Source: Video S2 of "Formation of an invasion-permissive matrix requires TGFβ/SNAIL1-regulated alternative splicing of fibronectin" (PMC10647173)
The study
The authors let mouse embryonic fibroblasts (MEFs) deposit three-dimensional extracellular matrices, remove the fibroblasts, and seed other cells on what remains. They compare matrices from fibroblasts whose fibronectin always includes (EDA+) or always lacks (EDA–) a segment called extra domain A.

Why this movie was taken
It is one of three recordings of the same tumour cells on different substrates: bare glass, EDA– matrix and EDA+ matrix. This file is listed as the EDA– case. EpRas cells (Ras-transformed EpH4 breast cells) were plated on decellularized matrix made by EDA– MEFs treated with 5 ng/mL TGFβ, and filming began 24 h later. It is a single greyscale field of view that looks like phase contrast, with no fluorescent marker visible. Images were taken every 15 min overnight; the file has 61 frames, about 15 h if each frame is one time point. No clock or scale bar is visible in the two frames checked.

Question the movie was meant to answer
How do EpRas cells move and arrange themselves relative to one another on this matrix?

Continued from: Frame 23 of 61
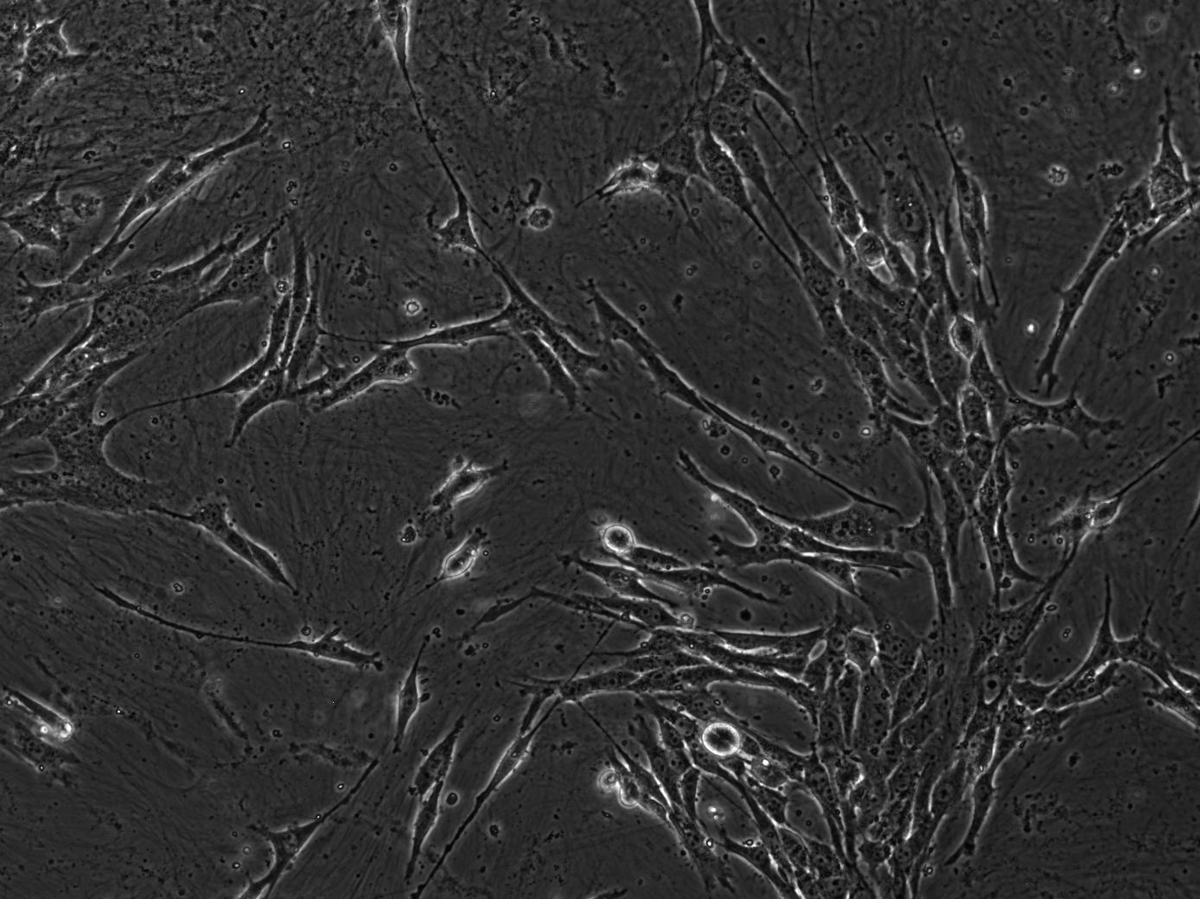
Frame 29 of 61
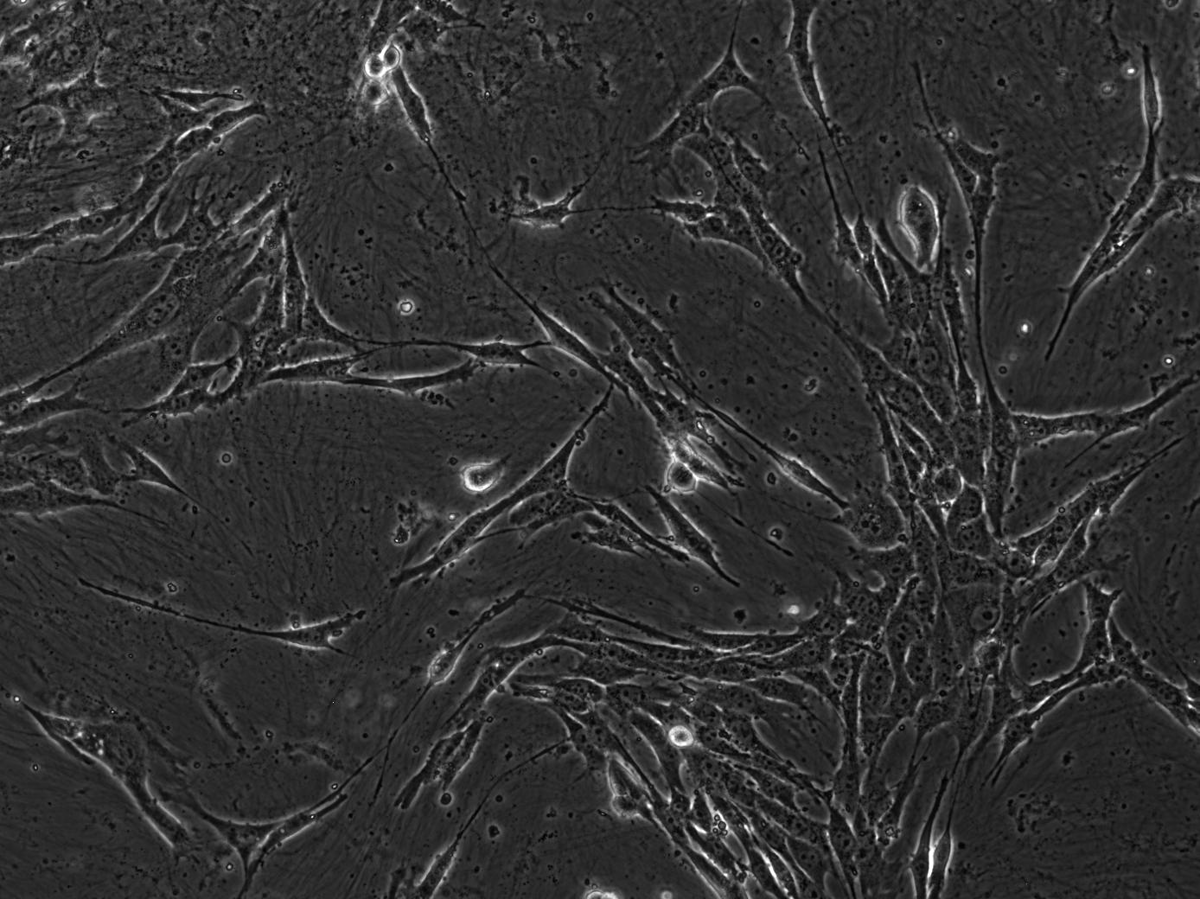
The EpRas cells divide and immediately put the progeny back into a rearranging network. The fan's large sphere, whose fate was open, gives way to uneven bright bodies and then two spheres. One re-spreads while a smaller one stays round at least 45 minutes, so daughters probably rebuild adhesions at different rates. Above the fan, two more cells go from round to doublet to flattened within 30–45 minutes, a clearer mitotic sequence. By contrast, the lone cell on the left rounds, then re-spreads within 15 minutes with no clear doublet.

Recruitment to the fan was only temporary: cells along its upper edge pull away over about an hour and join others in a branched group, with an arm that now reaches the diagonal chain and open matrix behind it. Actin-driven fronts and contracting rears probably draw them across, using weak, replaceable contacts. The fan's remaining spindles stay aligned, so local order survives turnover. Bright, touching spheres at the upper tether suggest further division, while the large oval body on the right is too recent to interpret.

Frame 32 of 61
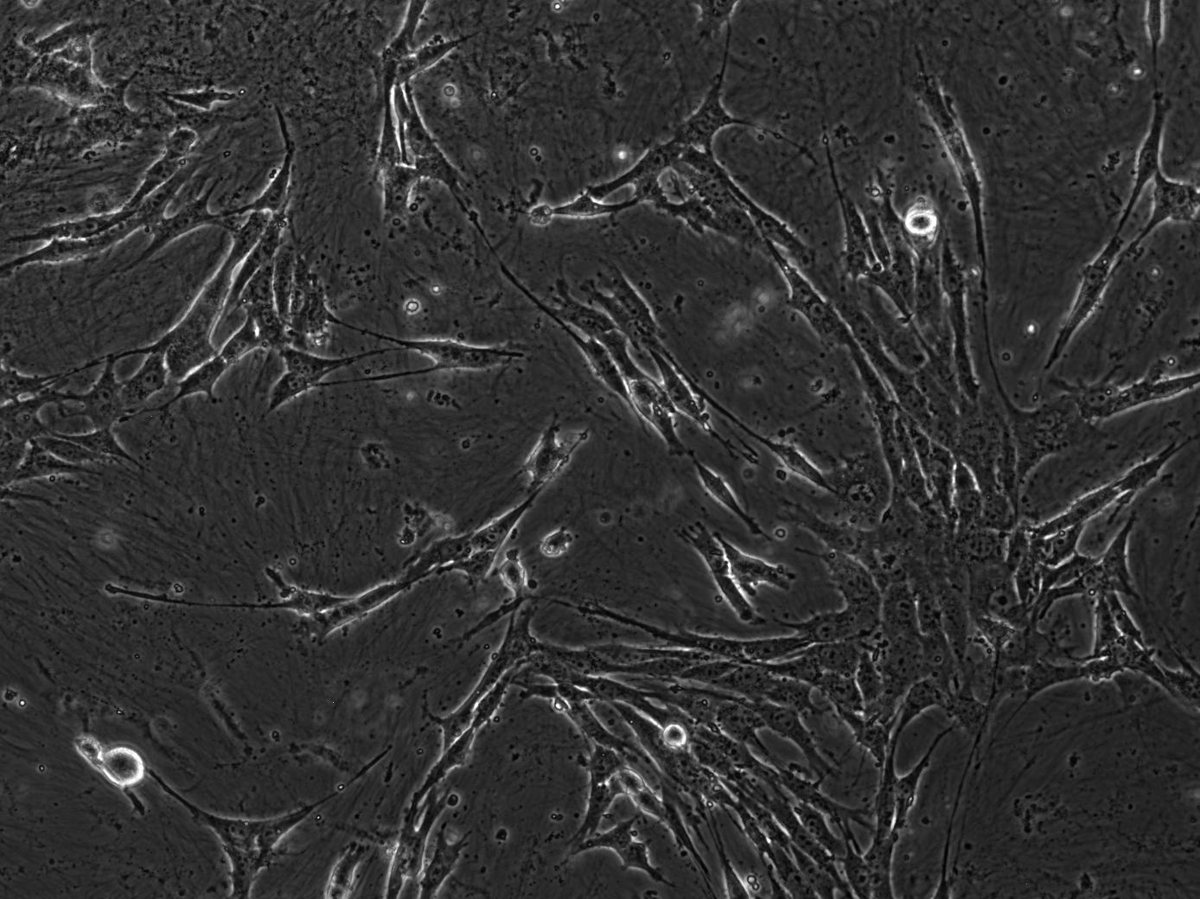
The EpRas network swaps partners again: the branched group withdraws its arm from the diagonal chain within one interval, and in that same 15 minutes its opposite end reaches the lone spindle, making one continuous cord that holds to the end of this interval. By 45 minutes the group's right-hand cells have broken away and huddle as a V-shaped pair. Probably fronts gain adhesion on one side while actomyosin contraction peels off weaker contacts on the other. The single sphere beside the group re-spreads and touches its shortened arm, so a rounded cell can rejoin the network without visibly dividing.

The upper-tether spheres flatten into parallel spindles, supporting division; bright bodies on the diagonal chain likewise become spindles, one briefly with a long tail. The oval body at right was a cell rounding: it becomes a smooth sphere, then a smaller, brighter body, perhaps dividing. The lower-left spindle also rounds, with a small attached body, so mitosis or injury is possible. The small round body in the fan still has not spread, weakening my reading of a slow daughter.

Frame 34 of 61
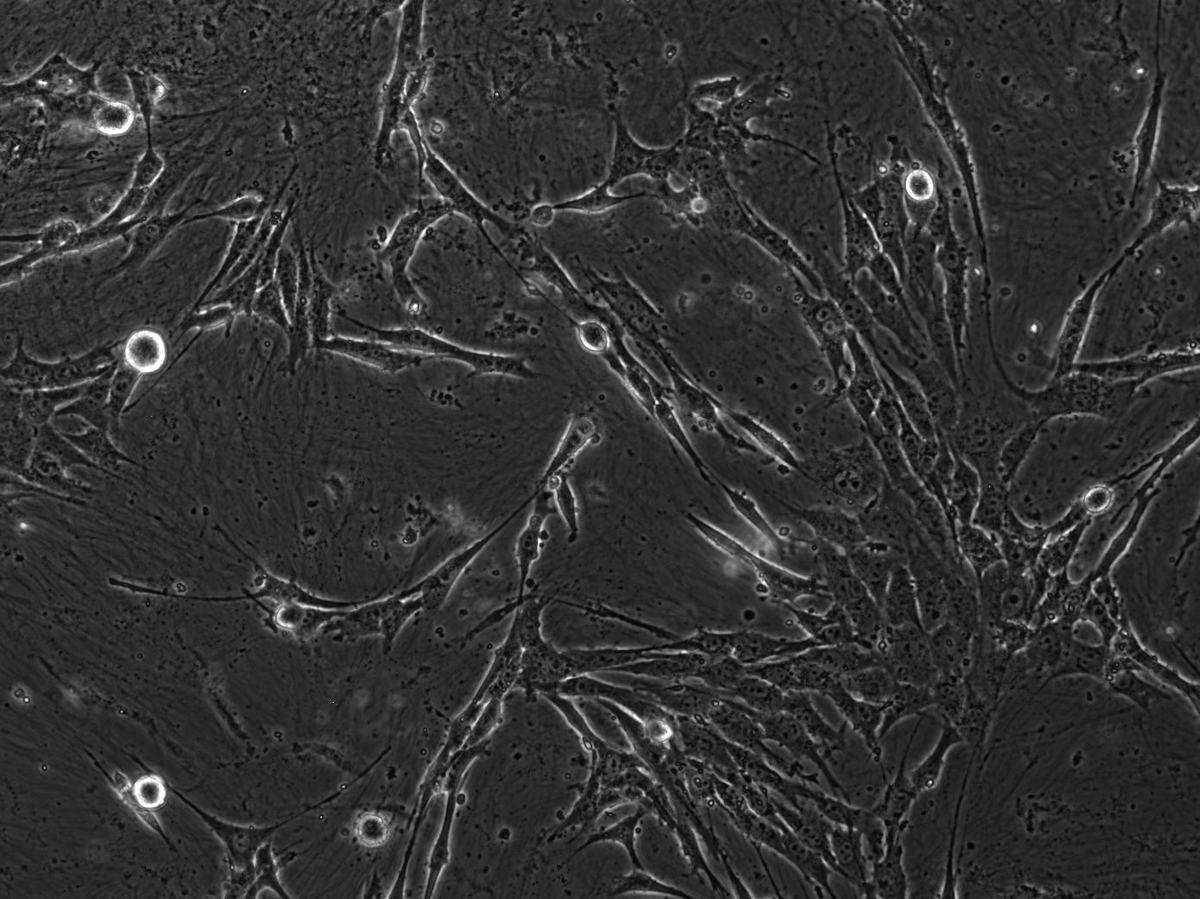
The EpRas network loses one bridge as another thickens. The cell spanning the gap between the left-hand group and the cells at the far left gathers into a bright, tapered body within 15 minutes, then becomes a smooth sphere, leaving mainly thin strands across the gap. That order fits adhesion loss plus rising cortical actomyosin tension, probably at mitotic entry, so rounding can itself thin a link. Meanwhile cells at the upper tether, where spheres had flattened into spindles, stretch along the slender process that joins them to the diagonal chain. Cell bodies line most of it by 30 minutes, perhaps with chain cells advancing from the other end, which suggests that a thin contact can act as a track. The V-shaped pair elongates and reaches the fan's upper edge, so its separation was brief.

More cells round at upper left, near the bottom and on the right-hand sheaf, without visible daughters yet. The compact body at upper right still has not split, weakening my suggestion that it was dividing. The lower-left sphere shrinks beside a flat spindle; either one daughter is spreading or a round cell is resting against a neighbour.

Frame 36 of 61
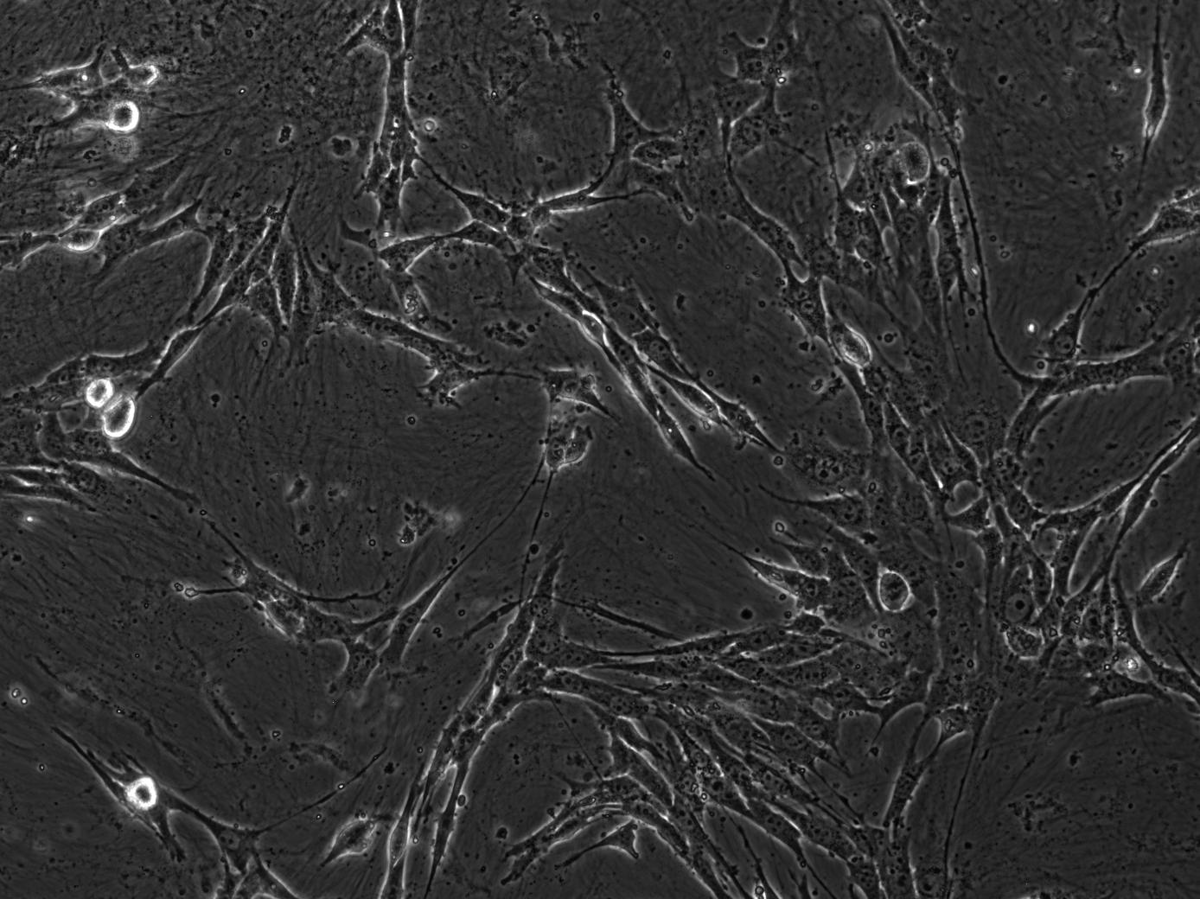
The EpRas cells restore the thinned bridge while its rounded cell divides. The sphere between the left-hand group and the far-left cells stays round for another 15 minutes, then becomes two touching bright bodies, supporting mitosis. Neighbours extend down the remaining strands and thicken the link again, so division need not break the network for long; the old contact probably guides their protrusion. On the diagonal chain, another cell goes from round to doublet to flattened spindles in 30 minutes, another clear division. The right-hand sheaf's sphere does the same: by 15 minutes it is two small bodies in line along the sheaf, and by 30 minutes both have flattened into the strand.

Partners also change. The left-hand group's right arm reaches the tip of the upright chain, whose bodies gather there and leave only threads toward the fan. This again fits protrusion on one side and actomyosin contraction on the other. The compact body at upper right dims and begins flattening without a visible pair, further weakening my division reading there. The lower-left sphere still has not split.

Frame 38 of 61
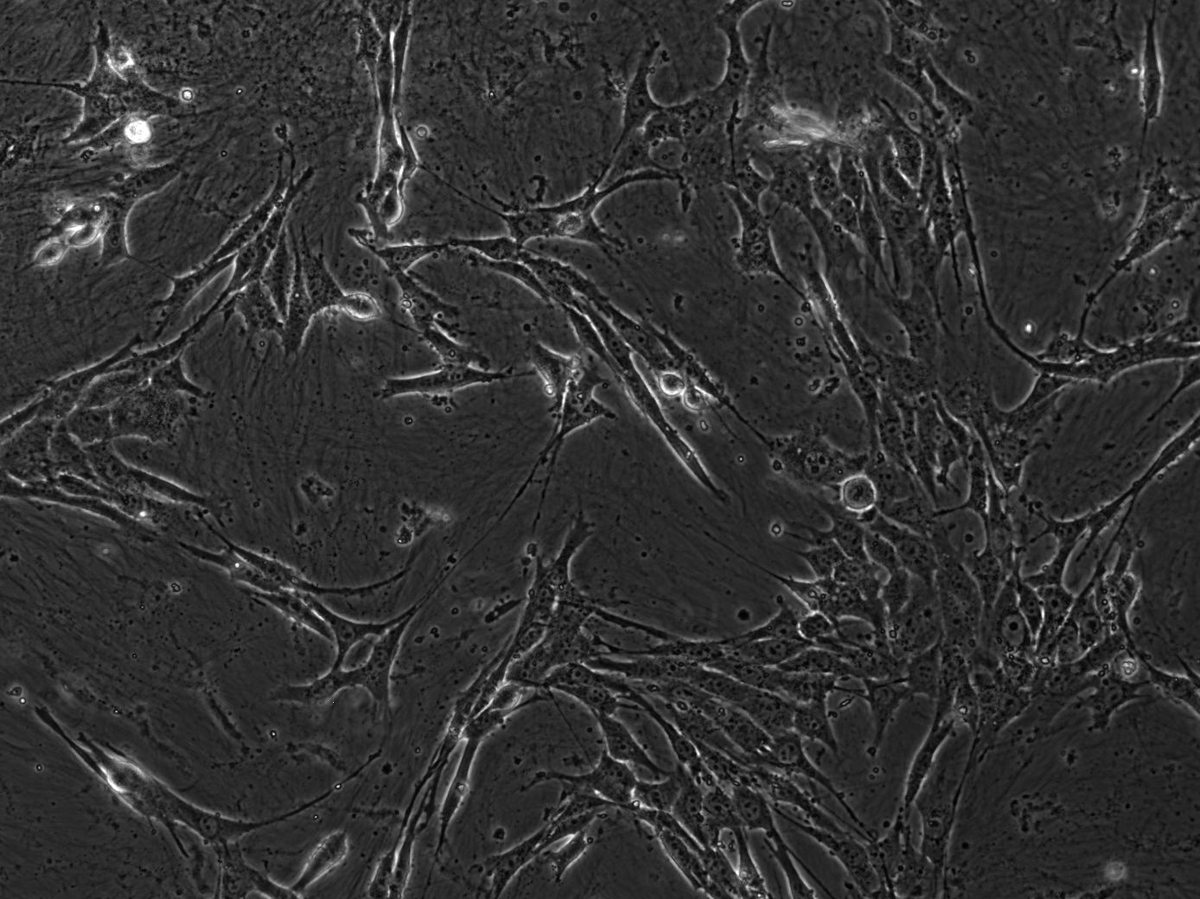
The EpRas daughters turn a narrow bridge into a broad contact. The two bright bodies between the left-hand group and the far-left cells mostly flatten within 15 minutes, and by 30 minutes thin, spread cells fill the gap beside the old strand. Renewed integrin adhesion and actin-driven spreading probably do this, so division here adds to a link rather than breaking it.

The opposite side loses its link. The left-hand group's right arm thins at its base and parts within 30 minutes; its cells stay with the upright chain, while a bright oval cell marks the group's freed edge. Contraction or rounding may have released it. Contact with the upper-left cells also thins to a thread, as a round cell there gives way to touching bright bodies.

On the diagonal chain, a sphere becomes a doublet within 15 minutes, supporting division. The compact body at upper right gives way within 15 minutes to two adjoining flattened outlines, so a late division is possible after all, though one may be a neighbour that lay beneath it. The lower-left sphere finally flattens into a spindle without a clear pair, weakening the mitosis reading.

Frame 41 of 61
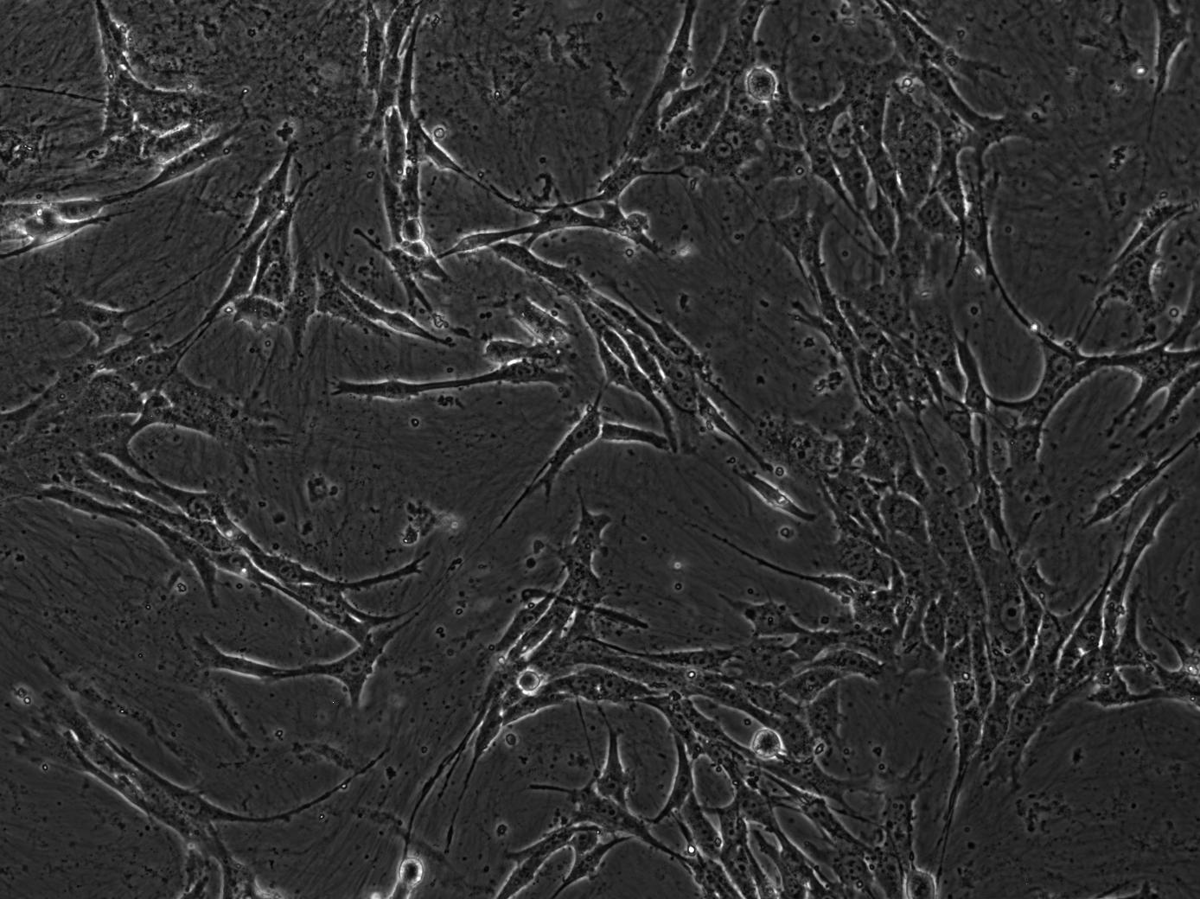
The EpRas cells divide at a broken link and start to close it again. The oval cell on the left-hand group's freed edge becomes two touching spheres within 15 minutes, then flattens into long spindles reaching across the gap. This favours my second suggestion, that mitotic rounding loosened the contact, and the daughters probably rebuild integrin adhesions as actin drives their fronts outward. Between that gap and the diagonal chain, a newly rounded cell gives way to two elongated bodies, probably another division. The chain's doublet spreads into parallel spindles.

The upright chain swaps partners: its cells draw in their long threads to the fan, while one extends sideways and reaches the diagonal chain, making a new bridge by 45 minutes. Near the diagonal chain's free end, a sphere appears just beyond the old tip and re-spreads within 15 minutes as a spindle along the same axis, with no clear pair. Probably the end cell let go, so rounding can also accompany detachment. Alignment persists, perhaps guided by matrix fibrils.

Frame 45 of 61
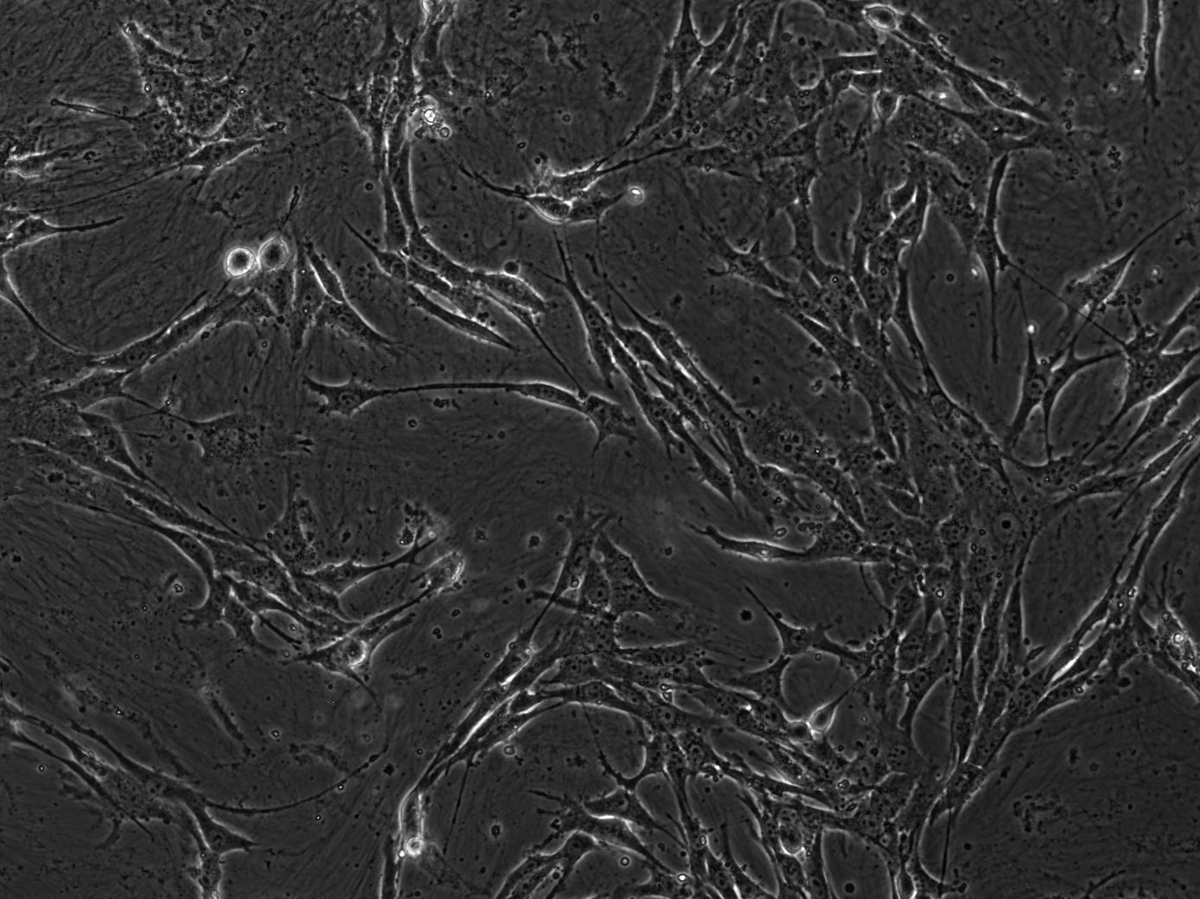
The EpRas cells can leave the network singly and cross bare matrix. The branched cell that had just bridged the clearing stretches out from the diagonal chain's tip, lets go within the next 15 minutes, then glides along its own axis as a compact spindle and reaches the cord on the far side about 30 minutes later. The bridge it made therefore lasted less than half an hour. This fits rear release followed by persistent, integrin-based crawling, perhaps along fibrils.

Farther up, an older, thin link from the upper-tether spindles, which now form their own upright chain, to the top of the diagonal chain breaks within 30 minutes. A cell beside the horizontal spindle then rounds in the gap, flattens within 15 minutes against that upright chain and keeps a thin tail to the spindle, replacing one link with another. It shows no clear doublet, and such quick re-rounding weakens my division reading there. The diagonal chain also parts from the upper cluster's arm, which contracts into a compact group.

In the left-hand group, two large touching spheres replace elongated bodies within 15 minutes; they may be daughters or neighbours rounding together.

